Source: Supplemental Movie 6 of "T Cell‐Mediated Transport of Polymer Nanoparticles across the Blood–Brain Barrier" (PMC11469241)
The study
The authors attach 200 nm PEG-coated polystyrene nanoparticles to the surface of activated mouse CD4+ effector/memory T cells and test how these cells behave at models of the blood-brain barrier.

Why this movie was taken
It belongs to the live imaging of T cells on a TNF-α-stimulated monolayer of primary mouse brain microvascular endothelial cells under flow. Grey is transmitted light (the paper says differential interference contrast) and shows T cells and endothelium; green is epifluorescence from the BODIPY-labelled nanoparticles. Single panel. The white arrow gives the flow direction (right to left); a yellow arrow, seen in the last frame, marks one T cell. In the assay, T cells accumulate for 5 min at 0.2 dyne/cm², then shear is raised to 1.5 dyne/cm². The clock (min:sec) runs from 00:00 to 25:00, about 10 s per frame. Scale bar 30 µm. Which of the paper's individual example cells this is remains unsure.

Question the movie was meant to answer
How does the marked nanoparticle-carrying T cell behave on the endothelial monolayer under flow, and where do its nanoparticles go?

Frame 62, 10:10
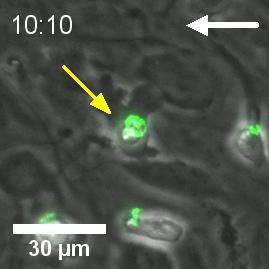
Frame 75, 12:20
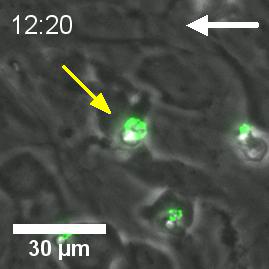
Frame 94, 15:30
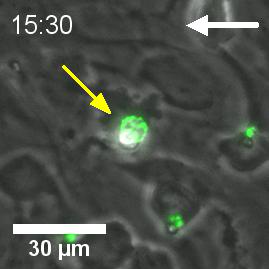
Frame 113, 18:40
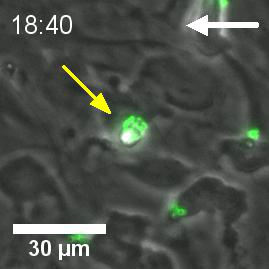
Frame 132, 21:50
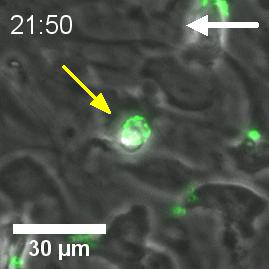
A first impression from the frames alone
Repeated entry and withdrawal, with the rear refilling as the lobes shrink. Seen: the rear swells near 14:30, 15:30, 21:50 and 23:20 as the dark lobes lose area, and narrows when they broaden, as near 16:10 and 20:40. The particle shell moves little throughout. The notes give a correlation of about -0.7 without delay. Inference: cytoplasm is probably exchanged through a fixed constriction while something that cannot pass, perhaps the nucleus, stays above. Reversible stalling is richer than a binary crossed/not-crossed score. Irregular intervals argue against a strict oscillator.

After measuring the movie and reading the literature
Stuck T cell: top swells as lobes shrink
In one T cell that stalled while crossing a blood-vessel cell layer, the particle-covered part on top shrank and swelled opposite to its spreading lobes during the last six minutes or so, but not consistently before.

The decisive tests are missing: the movie has no depth, volume or nuclear label, so exchange through a constriction cannot be tested. The relation also fails in part of the stated window.

The marked cell is the paper's own example of a particle-bearing T cell that stays partly crossed (Fig S9 right). Its bright, particle-covered rear stays pinned while dark lobes work around it. The paper reads such dark protrusions as lying below the endothelium; for this cell I take that as inference.

The rear does swell at frames 87-88, 94, about 131 and 141, and is small near 97 and 120. Lobes visibly broaden at 95-98 and 116-125. Over 11 steps between chosen frames, two lobe outlines both moved opposite to the rear in 7, disagreed in 3, and both moved with it in 1: 1 of 5 early, 6 of 6 late. Correlations agree: -0.06 to -0.13 in frames 81-115, about -0.8 in 116-151. Dark-pixel counts found nothing, though they miss pale lobes. The late window was chosen after seeing the data and is dominated by one swing: lobes 230, 124, 220 um2; particle patch 52, 79, 55 um2.

One statement needs correcting. The particle shell keeps its place but not its size; its area follows the rear (r 0.74). I infer that particles ride on a stretching rear surface.

Focus and halo are not fully excluded. Neighbours' particle areas and distant endothelium covary little with the rear, but neighbour sharpness reaches -0.50 against the marked particle area, and a patch beside the body +0.60.

Repeats: 0 of 5 other movies show it clearly, all by eye. The unmodified stalled cell in Movie 7 is at most a hint, since its rear hardly changes size. So I make no claim about stalled T cells in general or about particles as cause.

The nearest opened paper shows myosin-IIA-deficient T cells stalled with nuclei above and protrusions through. A bulky particle load, which the authors suggest hinders crossing, is an equally possible plug here. Stalling and its rise from 3% to 18% are already in the paper, and extension and retraction of protrusions during crawling are known in this system. What remains new is a late reciprocal change in projected area in one cell: a modest, uncertain addition needing confocal volumes with a nuclear label.

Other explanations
(1) Lobe activity and rear rounding are independent and coincide in one large late swing and smaller ones, about 25%. For: r -0.06 to -0.13 in f81-115, 1 of 5 early steps. Against: two outlines at -0.8 in f116-151.
(2) Focus or phase halo produces the opposite areas, about 20%. For: neighbour sharpness -0.50, adjacent patch +0.60/-0.59, lobe-zone brightening. Against: distant endothelium covaries little (-0.23 to +0.04 with rear; up to +0.30 with lobes), and the outer lobe edge itself moves.
(3) Full withdrawal and re-entry after f62, <5%: lobes never vanish. An earlier failed attempt at f24-31 is possible.
(4) Within the stalled state, rear contraction versus lobe retraction as driver: untestable.

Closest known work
Nearest opened: PMC3777879 (passages). Activated T cells without myosin IIA send protrusions and much cytoplasm through endothelium but stall with the nucleus above. Same: stalled body above with multiple protrusions. Differs: knockout, no particles, no reciprocal areas in passages read. PMC8121105 (passages): same endothelium and T cell type; many protrusions cross before nuclear insertion, and it cites extension and retraction of protrusions during crawling. Left as new: only the late opposite area changes of lobes and a particle-covered rear, in one cell. PMC3634075, PMC6051341, PMC6581778: abstracts only, so a closer precedent may exist.

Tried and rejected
Dark-pixel counts in four zones and three thresholds: no opposite relation above the body, weak negative below it (-0.11 to -0.35 at lag 0); they miss pale broad lobes. Subtraction of empty first frames: fixed endothelial lines confuse it. Watershed leaks and polar tracing misplaces the edge in some frames (f66, f104), so r for f41-80 is unreliable. Lag search: no consistent lag. Autocorrelation: no steady oscillator. Registration unreliable early; up to about 2 px apparent shift in late sampled frames, not corrected. Movie 7 was not measured.

